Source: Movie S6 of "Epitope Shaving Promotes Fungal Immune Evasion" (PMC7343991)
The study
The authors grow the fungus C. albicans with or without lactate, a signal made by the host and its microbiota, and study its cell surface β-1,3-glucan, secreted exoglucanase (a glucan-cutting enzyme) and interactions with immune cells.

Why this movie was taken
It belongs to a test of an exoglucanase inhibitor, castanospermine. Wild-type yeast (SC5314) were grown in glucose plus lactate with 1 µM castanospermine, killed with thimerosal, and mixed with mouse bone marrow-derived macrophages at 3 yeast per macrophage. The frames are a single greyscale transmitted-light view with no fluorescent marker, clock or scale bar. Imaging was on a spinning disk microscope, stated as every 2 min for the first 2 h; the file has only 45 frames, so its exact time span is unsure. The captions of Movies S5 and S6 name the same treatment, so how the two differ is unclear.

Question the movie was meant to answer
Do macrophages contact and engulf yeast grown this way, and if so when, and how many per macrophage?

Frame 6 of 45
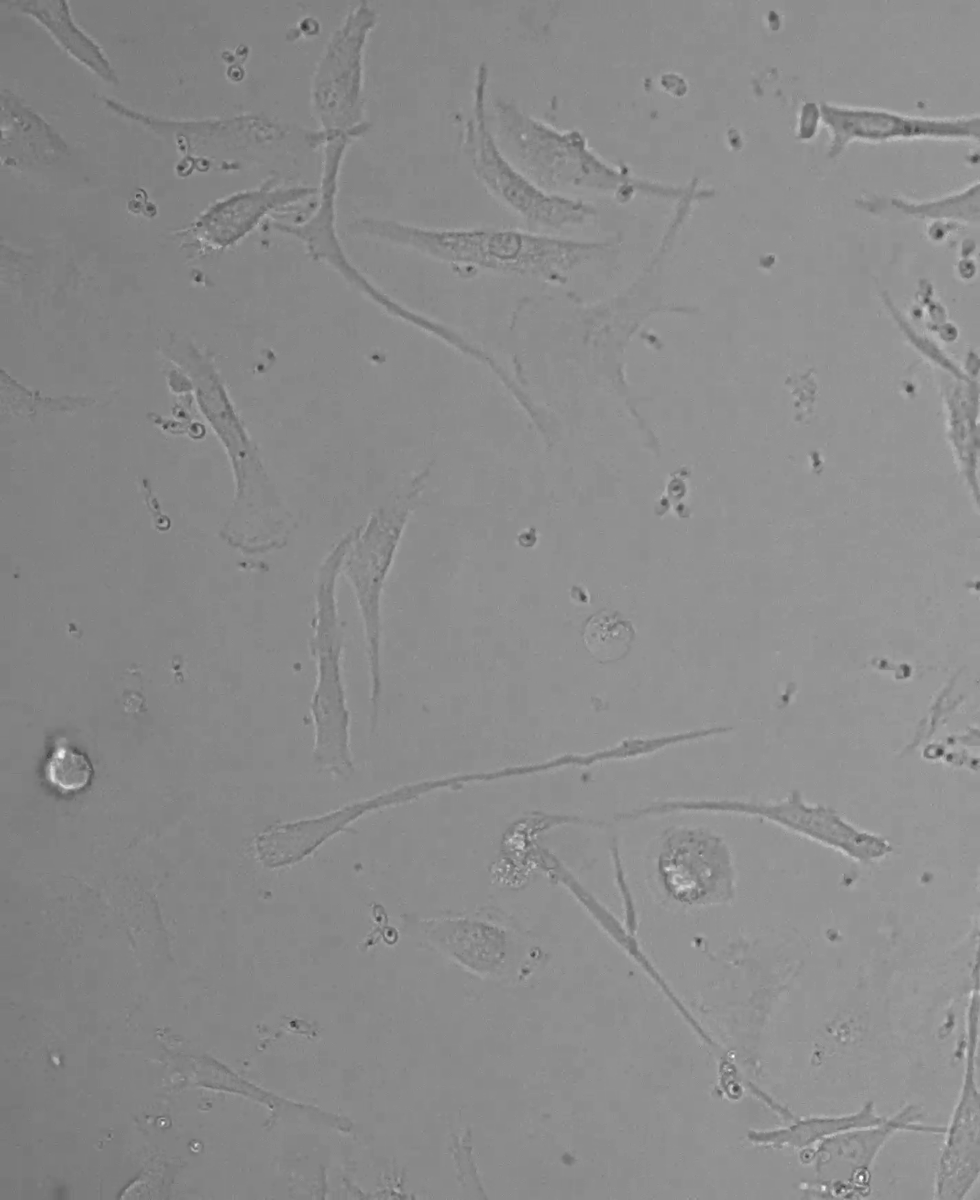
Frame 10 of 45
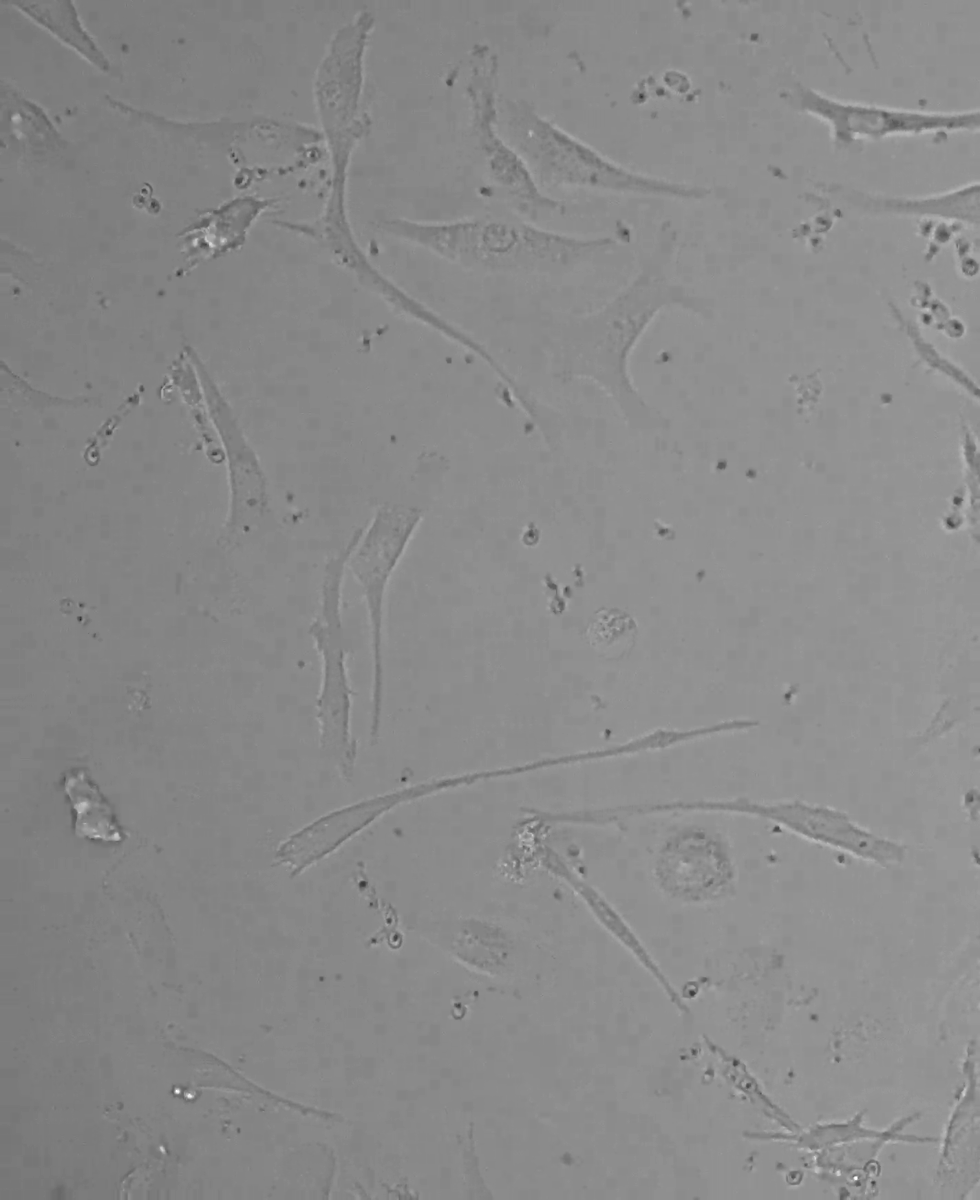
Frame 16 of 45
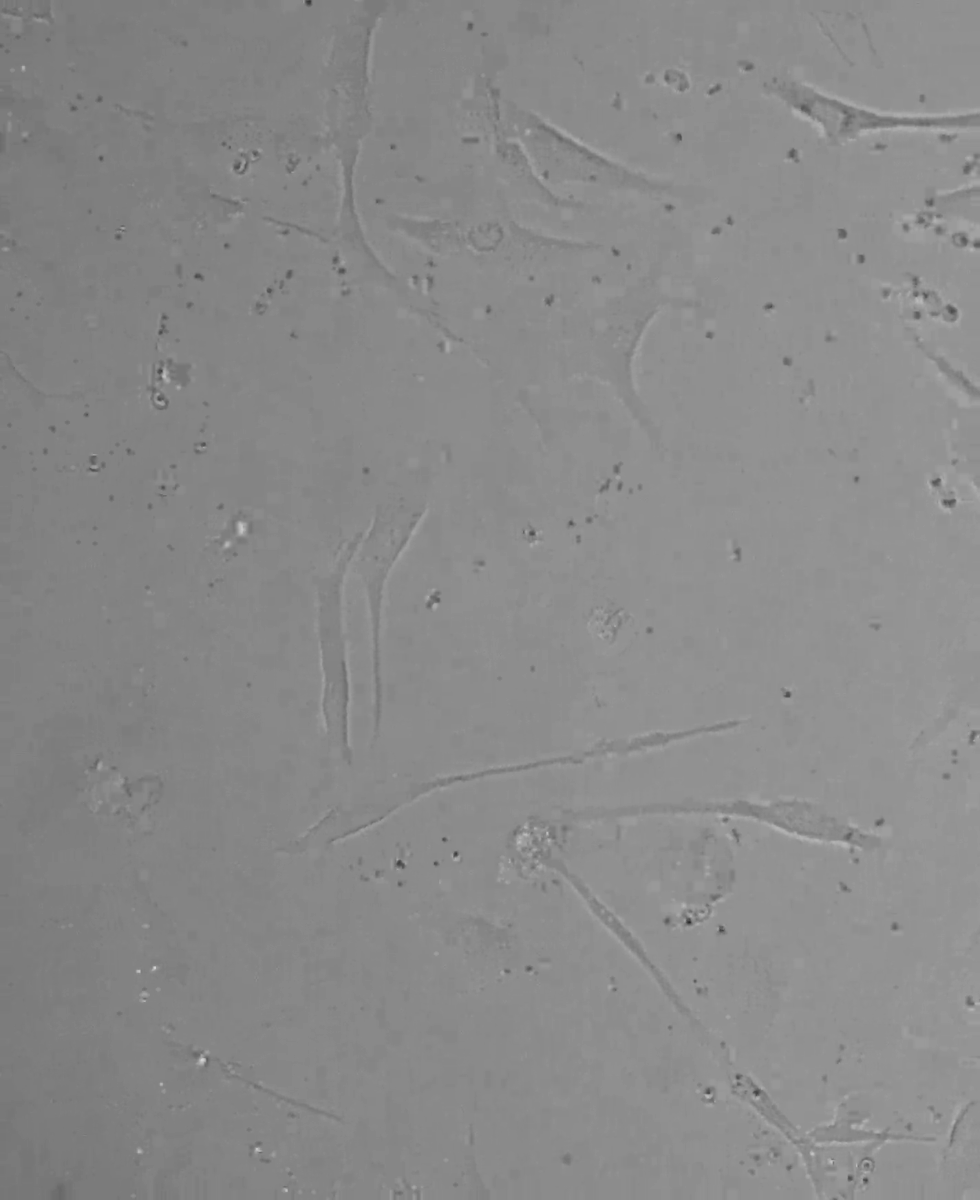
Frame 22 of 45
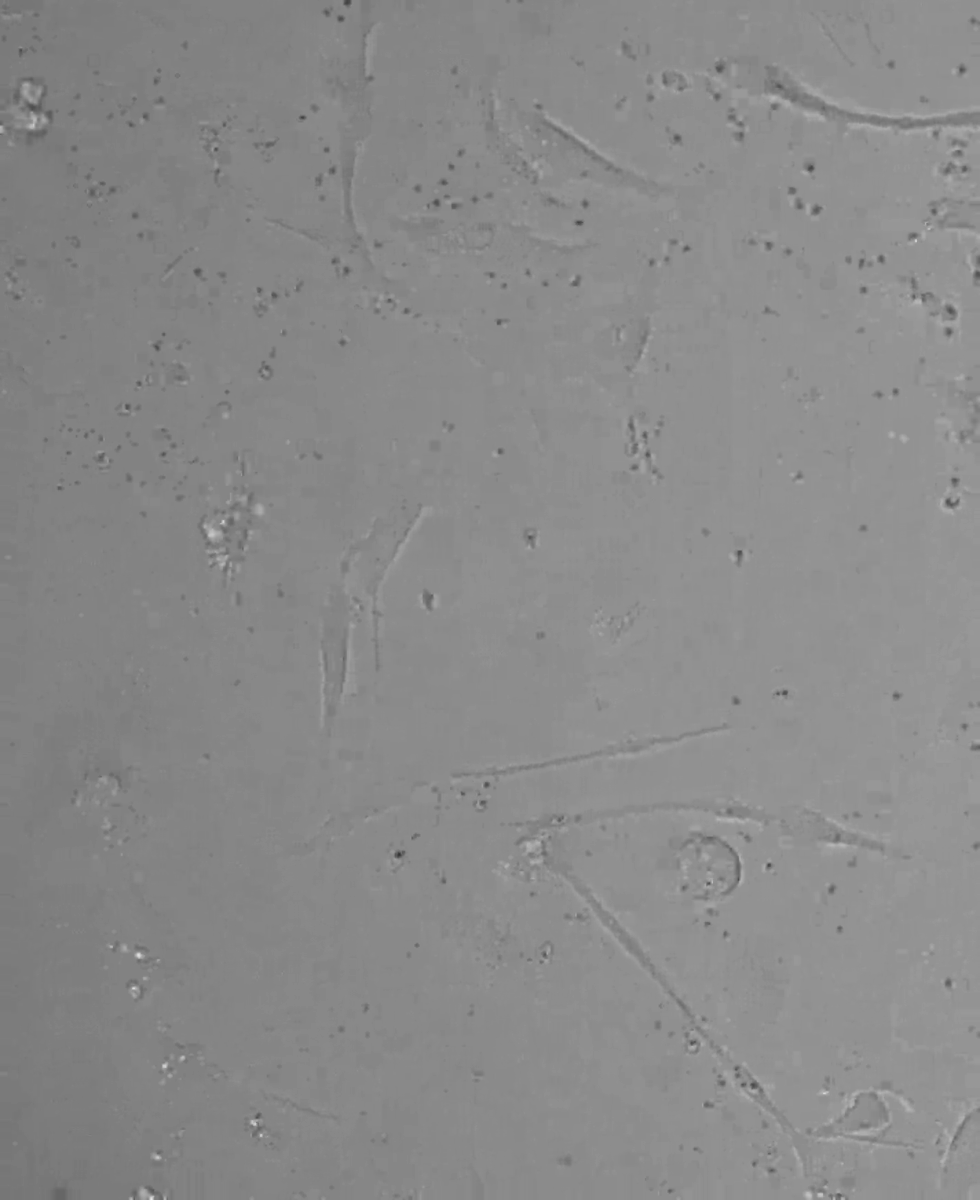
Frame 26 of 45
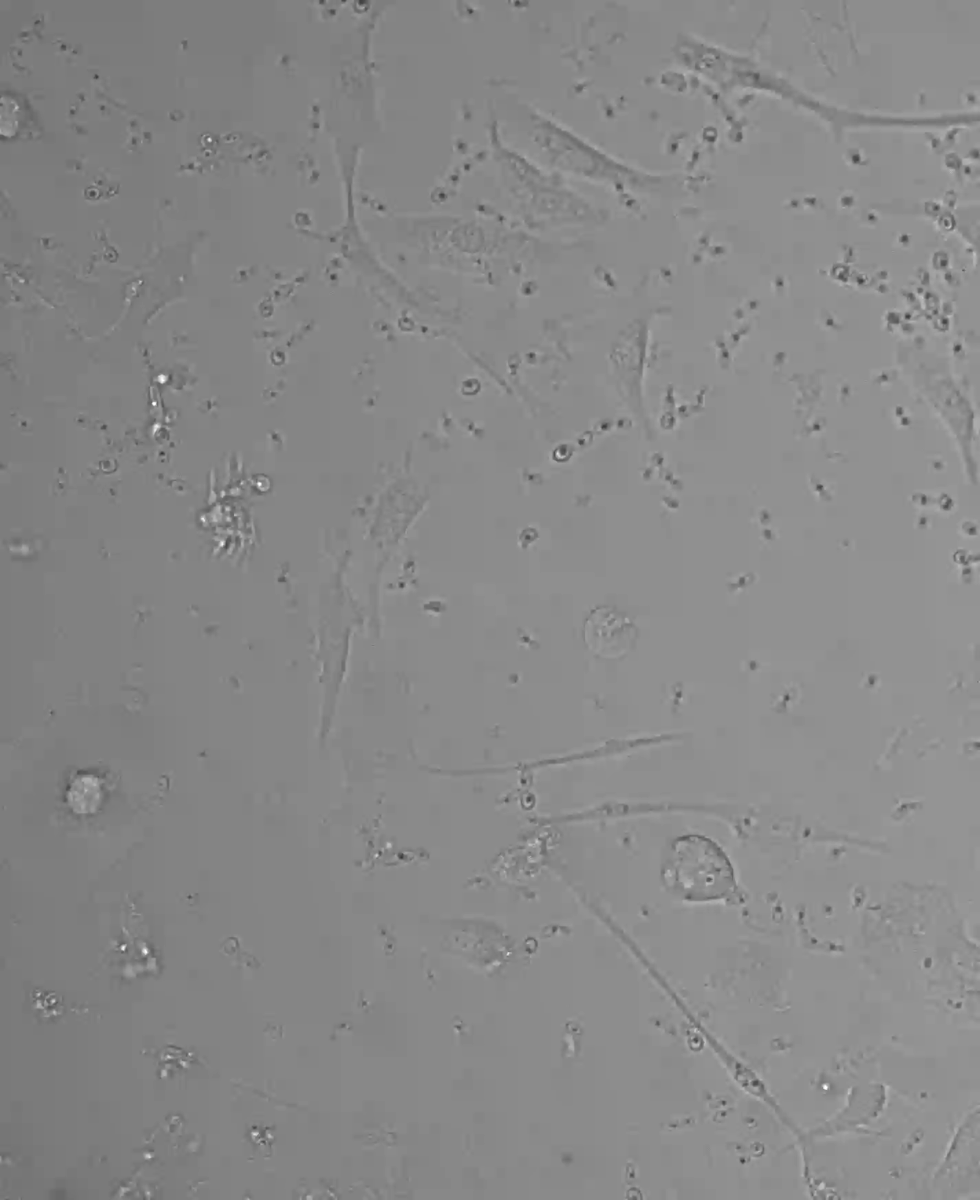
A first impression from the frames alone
Two yeast groups travel the same path in succession to the spot where a macrophage tail withdrew. Frames: one budded cluster stays put until about frame 14, moves toward the tail by frames 16-17 and stops. A second group then follows nearly the same route in steps and joins it in a column. A budded yeast close to the start of the route does not move. The visible tail has withdrawn and no membrane is seen along the path until the tail re-extends around frames 24-26. Inference: a retraction fibre or very thin lamella, below the contrast of this view, could be hauling yeast inward. The fixed neighbour argues against stage drift, but it does not exclude flow acting on unattached yeast.

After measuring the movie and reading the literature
Yeast clumps drift together, not hauled by macrophage
Two clumps of dead yeast do follow one another to a macrophage's tail, but yeast elsewhere, even beyond that cell, drift the same way at that time, so a shared drift explains the long trip better than the cell pulling them.

Untested first: nothing here labels membrane or actin, blocks either, or measures flow. What can be tested is whether yeast elsewhere move alike.

Yeast killed with thimerosal cannot move by themselves, so travel must come from a cell, the liquid or the camera. The first reader saw two groups travel in turn to a macrophage's tail and suggested hidden membrane was hauling them.

The travel is real for both groups, on overlapping routes. A budded neighbour stays put and whole-frame shifts are small, so the stage did not carry them. One detail is wrong: group 1 is already drifting in by frame 8, slows over frames 11-14, then goes on. An earlier cluster runs over the same ground in frames 3-7 on the same heading and does not stop at the cell.

The reader's refuting test was free yeast elsewhere moving in the same direction at the same time. All five other groups I tracked do, at 49-60 degrees above rightward against 65 and 60; one at lower left even rests until frame 13 and leaves in frame 14. But I chose these by eye, and two end at another macrophage. So I counted all loose yeast by area against time-shuffled pairs. In frames 8-18 they move up-right in five of six overlapping areas outside the cluster box. Those beyond the cell go up-right too, away from it (122 pairs along the heading, 60 against, p 0.012), where pulling by this cell would bring them back. That is the strongest evidence against hauling over the long path.

Some results go the other way. The lower-right area shows no drift. The stricter peak test passes in only one of the six areas, the pooled one. In frames 18-24 drift is weak: the peak passes nowhere and the heading count in three of seven areas. Earlier windows 9-14 and 18-23 also failed. The last steps of group 2 and the stop at the tail are thus open: adhesion, a short pull or fading drift all fit, and contrast is poor then.

Movies S5 and S1 show shared drift of loose yeast; S2 does not; S3 and S4 were not opened. Convection as the source is a guess.

The paper counts engulfed yeast and does not describe transport. Retraction of targets by cell extensions is known, so hauling would not be new in kind. The practical point is modest: in this movie, yeast arriving at a macrophage is not evidence of recruitment unless drift is subtracted.

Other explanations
1. Hauling over the whole path by a retraction fibre or hidden lamella: about 4%. For: the stop is at the tail; membrane below contrast would not show. Against: yeast beyond this cell move away from it on the same heading; an earlier cluster passes on that heading and goes on.
2. Drift plus a final pull or capture by the cell: about 20%, as an addition to the main explanation. For: group 1 rests at the tail over frames 17-19, clumps lie beside the re-extended tail by frame 26, and drift is weak in frames 18-24. The movie cannot separate adhesion, a pull and fading drift.
3. Stage or registration drift: under 1%.
4. Clump identities mixed up between frames: about 5%. Shapes persist, but steps are large and the codec degrades frames 17-21.

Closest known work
PMC6032007 (opened in part), nearest: filopodia-like extensions of receptor-expressing cells contact beads and retract them to the surface, with labelled actin. Same: target moves to a cell. Differs: visible extension; here none, and the motion is shared by yeast elsewhere.
PMC3791455 (opened in part): says filopodia have been reported to pull targets inward (citing Kress 2007, not opened) but saw no inward movement of surface-bound E. coli. Differs: attached bacteria.
PMC3305454 (opened, keywords found no match): Candida-macrophage video microscopy; its abstract concerns macrophage migration toward yeast.
One search on drift in dishes gave nothing in this setting. Nothing is left as new.

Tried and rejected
Quadrant drift vectors without a null were noisy and were replaced by a check. The first null run returned nothing and was redone smaller. Colour-coded projections were too crowded to read alone. Stage drift rejected. Group tracks were seeded by eye and refined by dark-blob centroid, so identity between frames is my reading. A check makes 14 comparisons without correction, and its areas overlap. The cone statistic's null is not centred on zero in several areas, so only the rank against shuffles is used. The same cone test does find the drift in the cluster box where it is visible (120 v 36, frames 8-18).

